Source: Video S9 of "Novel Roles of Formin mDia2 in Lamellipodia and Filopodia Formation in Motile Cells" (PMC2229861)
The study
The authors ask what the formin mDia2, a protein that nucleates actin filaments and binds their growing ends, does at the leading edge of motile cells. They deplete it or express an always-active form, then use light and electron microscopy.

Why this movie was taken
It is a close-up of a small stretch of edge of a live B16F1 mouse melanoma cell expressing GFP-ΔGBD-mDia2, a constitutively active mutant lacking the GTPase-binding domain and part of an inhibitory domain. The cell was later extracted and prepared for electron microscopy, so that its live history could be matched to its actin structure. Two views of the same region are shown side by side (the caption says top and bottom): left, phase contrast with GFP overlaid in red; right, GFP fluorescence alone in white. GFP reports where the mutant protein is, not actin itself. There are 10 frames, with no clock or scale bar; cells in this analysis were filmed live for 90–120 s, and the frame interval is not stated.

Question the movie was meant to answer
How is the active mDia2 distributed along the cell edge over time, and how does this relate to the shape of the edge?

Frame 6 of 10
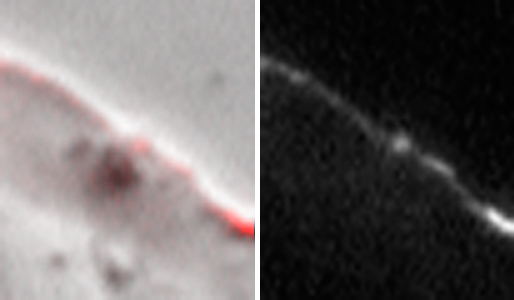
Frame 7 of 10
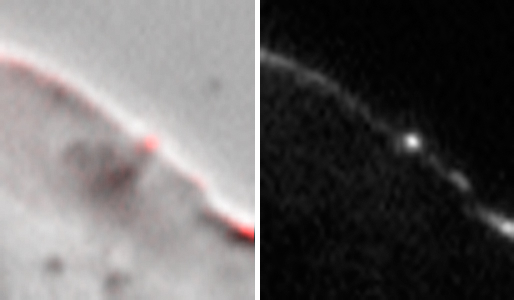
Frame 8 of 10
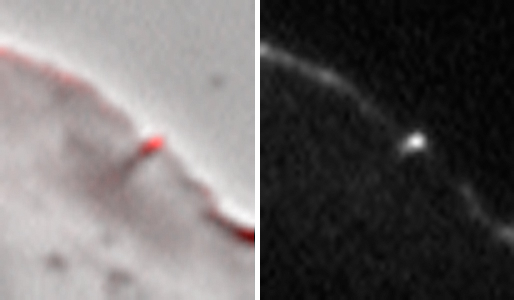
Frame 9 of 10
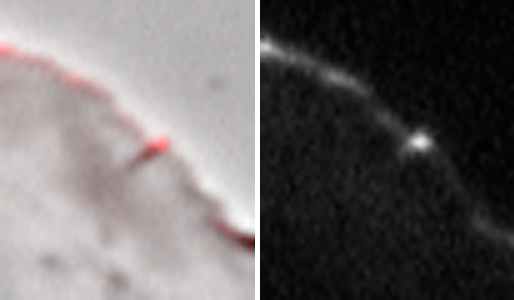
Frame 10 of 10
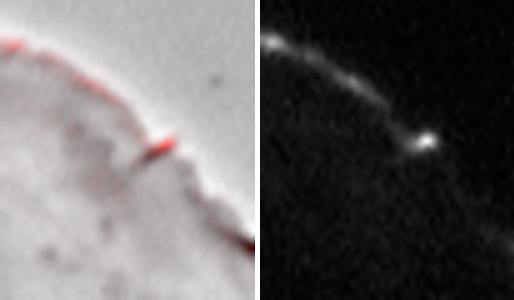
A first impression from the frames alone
The focus may intercept sideways-moving mDia2, leaving a depleted zone on its downstream side. Frames show: mDia2 patches drift along the edge in one direction in frames 4-6. Once the focus condenses (frame 7), the margin on the side the drift came from keeps its mDia2 line and later strengthens. On the other side, the short bar slides away and fades, and the margin is almost empty by frame 10. Established: formins stay on elongating barbed ends, so oblique filaments can carry them sideways along the membrane. Inference: a bundle tip that captures arriving barbed ends would cut off supply downstream while existing formin there drifts away or dissociates. This would explain the one-sided clearing better than general bleaching or display scaling, because both flanks share the same frames. The notes describe the two flanks separately but do not link them through the focus.

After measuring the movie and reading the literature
Formin clears one flank; blocked supply not shown
As a new spike forms on a moving cell, the edge on one side really does lose its formin, but part of that formin was already sliding away to a neighbouring spike and a second spike in the same cell shows the gap on the opposite side, so a blocked supply is not shown.

Active mDia2 marks the advancing margin of this melanoma cell. The reader saw one flank of a new focus empty while the other kept its line, and proposed that the focus intercepts drifting formin. The deciding test, photoactivation or exchange, cannot be run here, and the directional prediction came out in only 1 of 2 foci scored.

The clearing is real at this one focus. Downstream/upstream signal falls from 2.06 to 0.23 over frames 5-10, and four windows agree. Both flanks share each frame, so display rescaling is not the cause.

The cause is not the one shown. The bright downstream bar was already sliding away in frames 1-5 (284 to 320 px), before the focus existed. In Video S7, which shows more of the same edge, the bar runs on and ends as its own dot. No distinct upstream patch is seen to reach the focus after frame 7; one ends about 94 px short. In Video S8, another focus in the same cell, patches drift rightward first, but the gap opens on the left, upstream side (right/left 2.67 in frame 9, although 1.08 in frame 8). S5 looks two-sided by eye only.

Several measurements favour the reader. The downstream flank stays the brighter one until frame 7 and drops only after the focus condenses. The focus gains modestly: 1,483 to 1,887 raw over frames 7-10, and 2,411 to 3,584 in S7. The neighbouring dot's core did not grow (5,099 to 5,539) while the bar region around it fell from 12,314 to 7,348, so much of the missing line is unaccounted for. Between-frame brightness is weak evidence either way. Two of two drifting leading patches in this cell run on as distinct peaks, yet a downstream gap follows in one, so departure alone is not sufficient. Edge retraction is not upheld by the phase image.

The best account, at about 0.6, is that a drifting line splits into several foci, its leading core leaves, and the line between is lost without refilling. Drift, core departure and clearing are seen; capture, dissociation, actin loss and transport on oblique filaments are untested here.

The source shows this movie in Fig. 8F,G and reports condensation from a line in 31 of 31 nascent filopodia, with lateral movement and fusion in Fig. S5. Flank asymmetry is not discussed in the passages read. Lateral gathering is known for myosin X and for drifting actin bundles. What remains is a single measured asymmetry, of modest interest.

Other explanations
1. Focus intercepts formin and starves the downstream flank. For: the drop follows focus formation; the line's upstream end sweeps toward the focus early; focus signal rises 1,483 to 1,887 raw and 135, 122, 128, 172 relative to cytoplasm over frames 7-10; S7 focus region 2,411 to 3,584 and focus/older dots 0.53 to 0.73; part of the lost line is unaccounted for. These gains are modest and scale-sensitive. Against: drift away began earlier; no distinct patch is seen arriving after frame 7; S8 is opposite. Likelihood 0.15.
2. Local dissociation or loss of actin sites, independent of the focus. For: unaccounted line loss; EM shows sparse actin at this filopodium's root. Against: actin was not imaged live. My earlier sign of edge retraction, from the GFP trace at x=210 (196 to 221), is not upheld: phase-gradient edges are mixed and the outer halo keeps advancing, only more slowly at far right (159.5 to 153.5, frames 6-10). Likelihood 0.2 alone, often additive.
3. Scaling, bleaching or focus artefact. Against: ratios in one frame, four windows. Likelihood 0.03.

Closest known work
PMC2229861 (source; opened in passages): nearest; same movie and line-to-dot condensation. Left as new: only the measured one-sided clearing and its timing, one focus.
PMC5651867 (opened in part): myosin X moves laterally, puncta fuse and start filopodia; no flank depletion in passages read.
PMC7296148 (opened in part): lateral drift, collision and zipper-like fusion of actin bundles; no formin supply question in passages read.
PMC5206285 (opened in part): model of filament ends flowing laterally along the edge; no focus in passages read.
PMC10047565 (opened in part): active mDia2 at filopodial tips, but endogenous mDia2 not detected there in B16-F1, so the behaviour may be specific to the active mutant.
PMC2172658: not available.

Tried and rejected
Withdrawn from my first version: (a) that the missing formin mainly gathered into the neighbouring dot, since the dot core did not gain; (b) that the downstream edge fell back, since phase edges do not uphold it; (c) 'no clear gain' at the focus, since it gains modestly. S7 focus region fell 8,157 to 2,411 over frames 1-7 before rising, so conservation into the focus is not shown either; its boundaries were hand-set. First S7 kymograph contaminated by the clock, redone. S8: frame 8 ratio is 1.08, no gap in the near window; frame 10 left flank is at background, so only its sign is used. S5 kymograph has a bright fixed stripe and gap sides were not scored; S6 too dim.

